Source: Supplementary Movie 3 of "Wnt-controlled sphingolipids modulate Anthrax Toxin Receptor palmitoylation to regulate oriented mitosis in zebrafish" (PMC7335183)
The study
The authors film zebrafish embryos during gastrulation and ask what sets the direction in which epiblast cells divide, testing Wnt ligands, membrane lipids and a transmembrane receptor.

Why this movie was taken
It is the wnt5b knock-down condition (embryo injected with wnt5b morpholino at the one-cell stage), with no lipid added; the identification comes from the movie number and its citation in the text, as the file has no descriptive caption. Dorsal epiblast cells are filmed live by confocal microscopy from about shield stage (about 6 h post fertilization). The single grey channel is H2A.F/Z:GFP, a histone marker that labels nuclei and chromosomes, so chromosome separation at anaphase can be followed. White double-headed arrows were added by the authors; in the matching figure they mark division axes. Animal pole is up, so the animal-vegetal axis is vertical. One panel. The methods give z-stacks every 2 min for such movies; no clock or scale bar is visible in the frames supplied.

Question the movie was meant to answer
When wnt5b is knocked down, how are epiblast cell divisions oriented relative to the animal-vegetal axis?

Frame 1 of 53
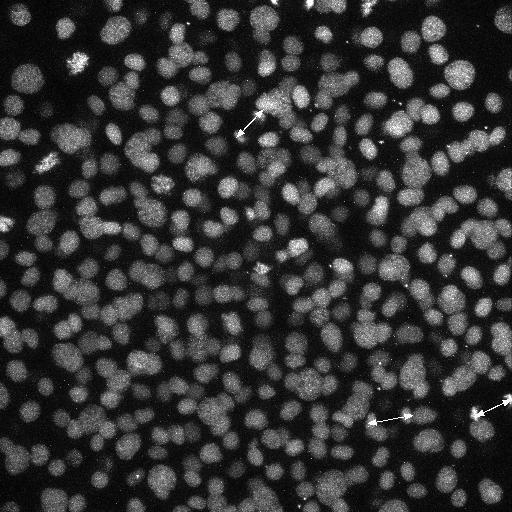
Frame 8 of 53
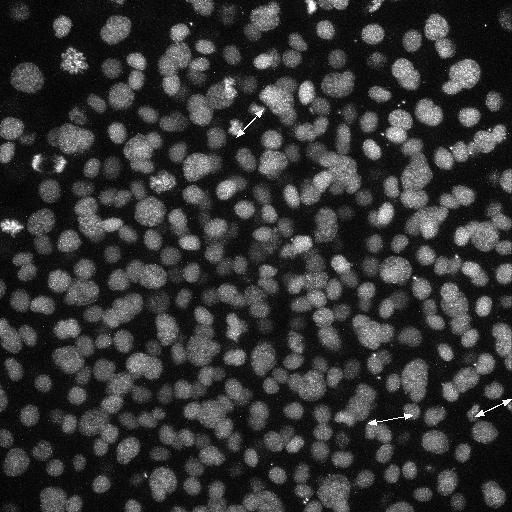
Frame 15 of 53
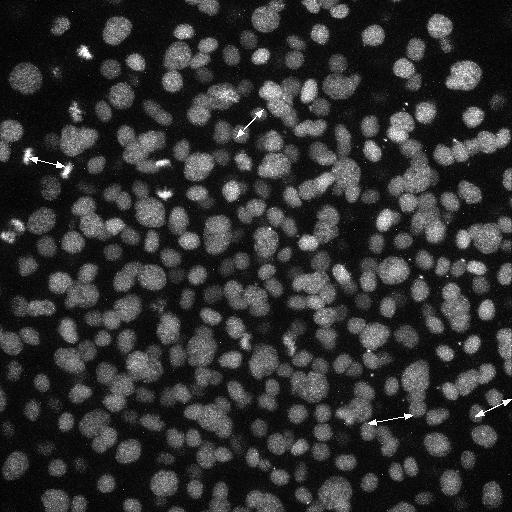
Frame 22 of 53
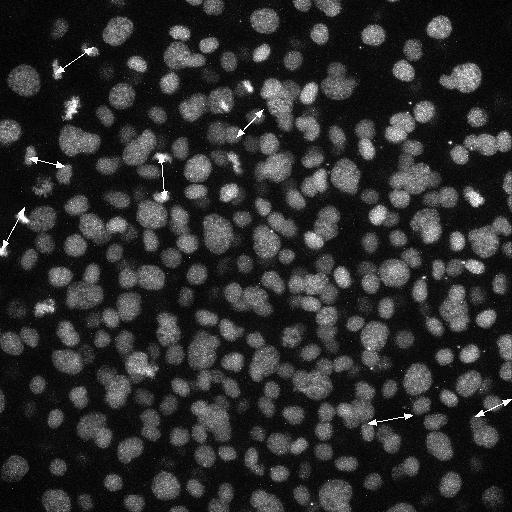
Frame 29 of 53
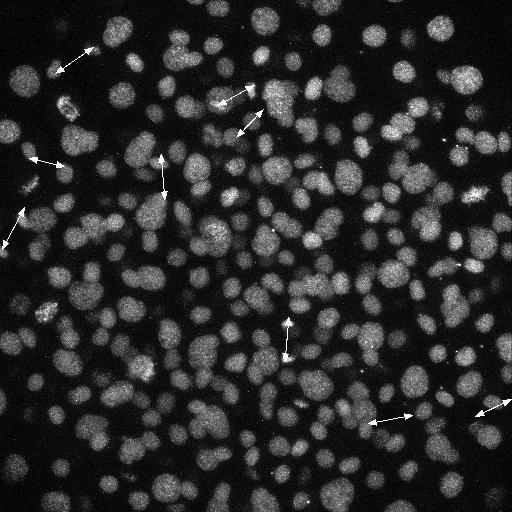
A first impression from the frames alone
Division axes may share a signed oblique tilt on one side, which the folded 0-90° tally hides. The notes count unsigned angles from the animal-vegetal axis. By my reading of the final arrows, 12 axes lean with the animal end to the right and 6 to the left. All nine divisions in the right two-thirds lean right. Six of the nine in the left third lean left. The right-hand nine have an axial mean about 50° from vertical and a mean vector length of about 0.64 (Rayleigh p about 0.02, uncorrected). The left-hand nine show almost no coherence. Inference: knock-down cells may keep a local oblique or mediolaterally patterned bias, perhaps from tissue stress, convergence toward the midline or position on the curved embryo, and folding the angles would average it out. I chose the split after seeing the data. Axes near 5° or 75-80° carry weak sign information, and all 18 together are not significant (p about 0.2).

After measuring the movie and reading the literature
One-sided tilt of cell divisions probably chance
In one zebrafish embryo lacking Wnt5b, all nine marked divisions in the right two-thirds of the view lean the same way, but four neighbouring cells carry most of the angular agreement, and five movies of other conditions do not show it.

The decisive test, another wnt5b knock-down embryo with the boundary fixed in advance, could not be run; no second such movie was identified and depth data are absent. What follows concerns 18 divisions in one embryo.

In normal gastrulae, dorsal epiblast cells divide along the animal-vegetal axis; without Wnt5b the paper finds random directions. The first reader asked whether a shared slant survives on one side and is lost when angles are folded to 0-90 degrees.

The slant is there. Twelve of 18 arrows lean right: 9/9 in the right two-thirds and 3/9 on the left. The right nine average 50 degrees with vector length 0.64 (p 0.02). Chromosome pairs agree with the arrow's sign in 14/14 measurable cells.

It is fragile. Letting the dividing line move gives angular p 0.12 against uniform axes and 0.18 against shuffled positions. Four neighbours at 42-61 degrees carry most of the coherence; the other five (80, 5, 79, 5, 65) show no significant direction (p 0.51), and four of those barely have a lean. Six degrees of error breaks nine-of-nine in about four draws of ten.

Several results point the other way. A sign-only scan remains at p 0.009-0.024, the tightest four-neighbour group gives 0.02-0.05, and dropping any one cell leaves p 0.009-0.052. The five other cells share the cluster's mean, 53 degrees. These statistics were chosen after the pattern was seen, but they keep me from near-certainty.

In five movies of other conditions, right-leaning fractions in the same region are 4/10, 4/10, 9/19, 8/24 and 6/13. Two of these are randomised conditions, wnt5a and probable sptlc1 knock-down.

No cause was shown. Lines converging on the animal pole should tip right-hand axes left; the probable control tends that way, this embryo the reverse. Nuclear flow here is weak and poorly fitted, with right-hand extension vertical; stress was not measured.

The folding premise is wrong for the paper's pooled data. Fig. 2j plots 0-180 degrees and the test has 17 degrees of freedom: 342 divisions, ten embryos, chi-square 24.32, p 0.11 by my calculation. Supplementary Fig. 2a follows seven spindles but seems to reflect angles at the axis, so it does not decide lean. The passages and figures read never split angles by position, so mirror-image or embryo-specific tilts could cancel.

I conclude that the counts are right and the biological reading unsupported: most likely a post hoc cut through random axes (about 78%), with about one chance in eight of real local alignment.

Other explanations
1. Real local alignment in the upper-middle four cells or right-hand region (about 12%). For: 4/4 cells at 42-61 deg although arrows first appear at frames 1, 25, 42 and 51; nominal p values above. Against: post hoc, one embryo, no overall neighbour alignment. Cause untested with a nuclear marker.
2. Tissue strain, stress or convergence (about 4%). Block correlation gives right-hand extension at 0 deg, not 50 deg. But the fit here is poor (R2 0.07 and 0.31) and stress was not measured, so this is weakened, not excluded. In the probable control the same code fits well (R2 0.87, 0.58), with contraction across and extension along the A-V axis.
3. Meridian projection on a curved embryo (about 3%). Converging meridians should tip right-hand axes LEFT. The probable control has that sense (left half 9/13 lean right, mean +15; right half 14/18 not right-leaning, mean -7), though its trend is only p 0.065. This embryo is opposite. No 3D surface available.
4. Mounting rotation (about 3%). It should shift both sides together; small rotations do alter the 9/9 count.
5. Selective annotation (not quantified). No clear usable unmarked anaphase was found in the right field; some dim or edge figures were ambiguous, sampled not exhaustive.

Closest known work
PMC7335183 (source; the only paper opened): same cells and treatment; signed, pooled division angles reported as random over 10 embryos. What is left beyond it: the split by position, seen in one embryo and not established.
PMC11165716 (search abstract only, a check, not opened): stress anisotropy orients divisions in Drosophila embryonic epithelium; kind of mechanism proposed, another animal, measured stress.
PMC4197447 (search abstract only, a check, not opened): division orientation varies by region in zebrafish lens epithelium; different tissue and stage.
The paper's ref. 5 on oriented epiblast division was not returned by searches and not read. No returned title or opening described a side-dependent tilt in wnt5b-deficient epiblast; only five searches were made.

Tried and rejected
Meridian curvature: wrong sign on the right. Affine tissue strain: poor fit, axis not 50 deg. Global mounting tilt: does not explain one scattered and one aligned side. Misdrawn arrows: signs match chromosomes in 14/14 measurable cells. Repeated frames: none (frame differences 12-16). Unmarked divisions as hold-out: none usable. Midline, top/bottom and thirds splits: only those containing the same four-cell group are nominally significant.
Positive control: the same code finds strong A/V alignment in rescue and probable control movies (R 0.55-0.76). Against a simple 'nothing elsewhere': wnt5b MO + sphinganine shows some spatial dependence of angle (permutation p 0.04), and neighbour alignment is borderline there and in the probable control (p 0.061, 0.056); in those movies cells cluster around vertical and there is no one-sided lean.

